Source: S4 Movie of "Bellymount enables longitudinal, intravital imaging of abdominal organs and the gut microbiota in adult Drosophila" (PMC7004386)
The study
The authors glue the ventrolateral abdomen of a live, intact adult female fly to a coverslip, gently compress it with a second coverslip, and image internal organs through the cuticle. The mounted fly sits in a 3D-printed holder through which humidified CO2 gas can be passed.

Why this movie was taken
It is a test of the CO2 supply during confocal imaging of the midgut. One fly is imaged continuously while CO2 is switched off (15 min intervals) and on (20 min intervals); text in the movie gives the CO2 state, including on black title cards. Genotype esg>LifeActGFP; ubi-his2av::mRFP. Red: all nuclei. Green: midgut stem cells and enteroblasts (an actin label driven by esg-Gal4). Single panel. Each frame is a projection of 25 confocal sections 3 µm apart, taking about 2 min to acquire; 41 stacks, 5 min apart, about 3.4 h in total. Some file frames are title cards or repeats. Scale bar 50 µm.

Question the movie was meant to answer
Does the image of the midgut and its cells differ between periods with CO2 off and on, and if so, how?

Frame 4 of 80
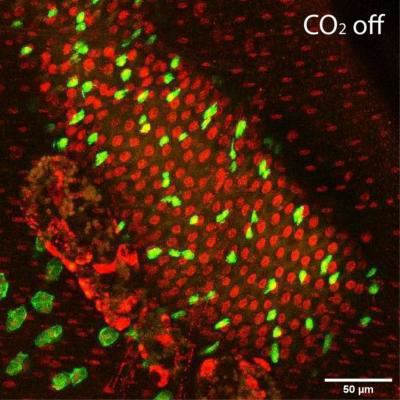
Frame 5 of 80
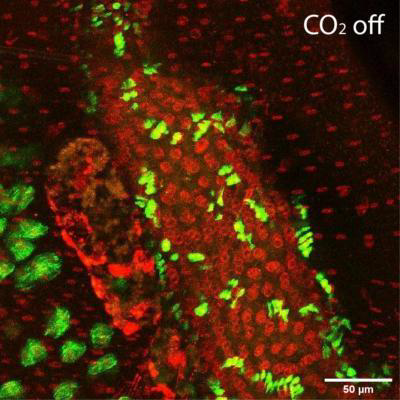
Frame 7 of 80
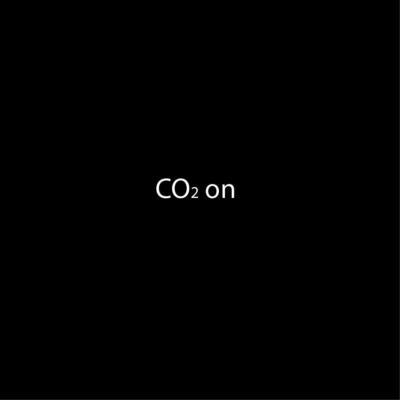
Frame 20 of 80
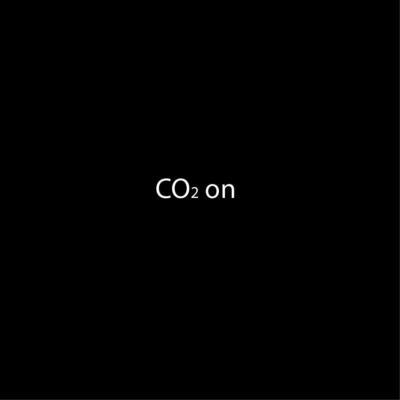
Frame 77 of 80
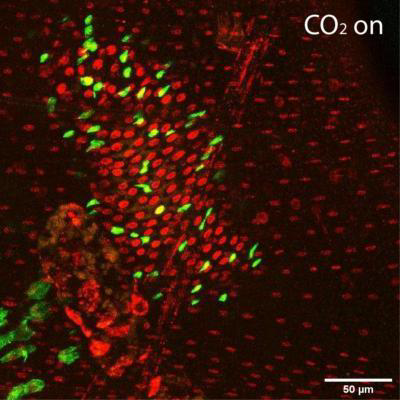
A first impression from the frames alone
A steady one-way slide of the gut under CO2, unlike the disorderly off-period motion. Seen: in frame 74 progenitors form long, nearly parallel rows of crisp, evenly spaced slivers, and enterocyte nuclei are drawn into rows along the same direction. In the off stacks of frames 5 and 18, sliver groups point in various directions and many nuclei look dim and hazy. Inference: there may be two modes of motion. One is fast and disorderly, during free activity. The other is slow and coherent, perhaps the gut wall relaxing, losing tension or being pulled as the anaesthetic takes hold. By the notes, this was the only one of six on periods whose first stack was smeared, and it was followed by larger drifts than the other on periods and by recession of the lower gut. Regular spacing could also arise if a rhythmic contraction is aliased by the section interval.

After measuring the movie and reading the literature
Smeared CO2-on gut image resembles one CO2-off image
One of 21 images labelled as anaesthetised shows each gut cell several times in neat rows, but a gas-off image shows much the same rows, so this is probably ordinary gut movement near the gas switch, although its direction and cause cannot be read from a single flattened image.

Two tests that would settle this cannot be run: the raw sections and a gas log are not available. Direction, speed and cause of the movement in frame 74 therefore stay untested.

Each image collapses 25 optical sections taken over about 2 min, so a gut that moves during the stack is drawn with each progenitor several times. Frame 74, the first stack of the last CO2-on period, is clearly smeared: 37 evenly spaced triplets of green slivers against 2-13 in the other 20 on stacks. Its nuclei are also the most aligned of all 41 stacks (0.34), which speaks for something ordered and against my reading.

The claimed contrast with the off periods is nevertheless weak. Off frame 19 has a long row of slivers in the same part of the gut, with similar axial order (0.54 against 0.56) and more triplets (54). The paper enlarges what looks like this very row in Fig 1F as its CO2 OFF example. Six of 20 off stacks have as many triplets as frame 74, but only frame 19 is also as ordered across the whole image, so the reader's refutation, rows appearing often in off periods, is only partly met.

The hazy comparison was made on frames 5 and 18, both second stacks after the gas went off. Second stacks are the lowest in nuclear contrast of the first three in 6 of 6 off periods (48-54), perhaps because the fly is waking (inference). Frame 74 (67) lies in the range of third off stacks (63-83).

A steady slide cannot be read from this image. A maximum projection has no order: shuffling simulated copies changes nothing. Random jumps reproduce all three measures of frame 74; simulated slides and back-and-forth motion overlap with each other and exceed its nuclear alignment, but the model is too simple to exclude a slide. The later retreat of the lower gut occurs in 2 of 6 on periods, once without smear.

I favour ordinary movement continuing across the switch. The stack counts show that the schedule varied. Against this, 5 of 6 first-on stacks are already crisp, so a delay must have been particular to this period.

What is left as new is small: 1 of 21 on stacks breaks the caption's 'no repeated images'. Movement as a cause of repeated or blurred gut images is known. One fly and one stack cannot establish a second mode of motion.

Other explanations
1. Slow one-way relaxation or pull as CO2 takes hold (about 10%). For: highest nuclear alignment of 41 stacks; shift of about 30 um by frame 75 (only 6 matched tiles, so weak). Against: a close match in off frame 19; retreat at 60-61 without smear. One-way cannot be tested: reordering simulated copies gives an identical projection, and simulated slides and back-and-forth motion overlap.

2. Rhythmic contraction sampled at the section interval (about 7%, overlapping the best explanation). For: regular spacing; rapid peristalsis reported; S3 displacement at 6 s sampling tends to reverse (lag-1 -0.05 to -0.40, 20 of 20 tiles). Against: registration noise also gives negative values; the detector favours about 5 um in all frames.

3. Spliced or wrong frame (about 2%). Frame 74 is not a repeat of its neighbours in the file.

4. Display or compression artefact (under 1%). Epidermal nuclei stay single, though they lie in shallow sections and do not control for later movement.

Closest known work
Nearest: PMC7004386, the source (passages read, Fig 1, S2 and S3 viewed). Same: repeated cells from movement, with a coherent row in Fig 1F. Left over: one on stack that breaks the caption's 'no repeated images'.
PMC6277200 (passages read): about 90% of raw midgut movies without anaesthetic blurred by contractions and animal movement; no CO2 switch.
PMC8546075 (passages read): CO2 before imaging to minimise midgut movement; onset not covered in them.
PMC7187339 (passages read): review of movement artefacts, including gut peristalsis.
PMC6037484 (search summary only): software correction of such motion.
Two searches touching CO2 and gut motility returned no report of a slow slide at CO2 onset.

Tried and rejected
Tile autocorrelation did not flag visible rows; not used.
Low-threshold triplets: background peaks; replaced by the stricter version.
My first simulation seemed to put frame 74 outside whole-gut slides on triplet count. With fewer copies, local slides and more seeds that argument failed and is withdrawn.
Tile matching 74 to 75: 6 scattered matches, no usable direction.
S3 reversal test: confounded by registration noise.
Earlier statement that all later off stacks have large green area left out frame 44, where the gut is almost out of view; corrected.

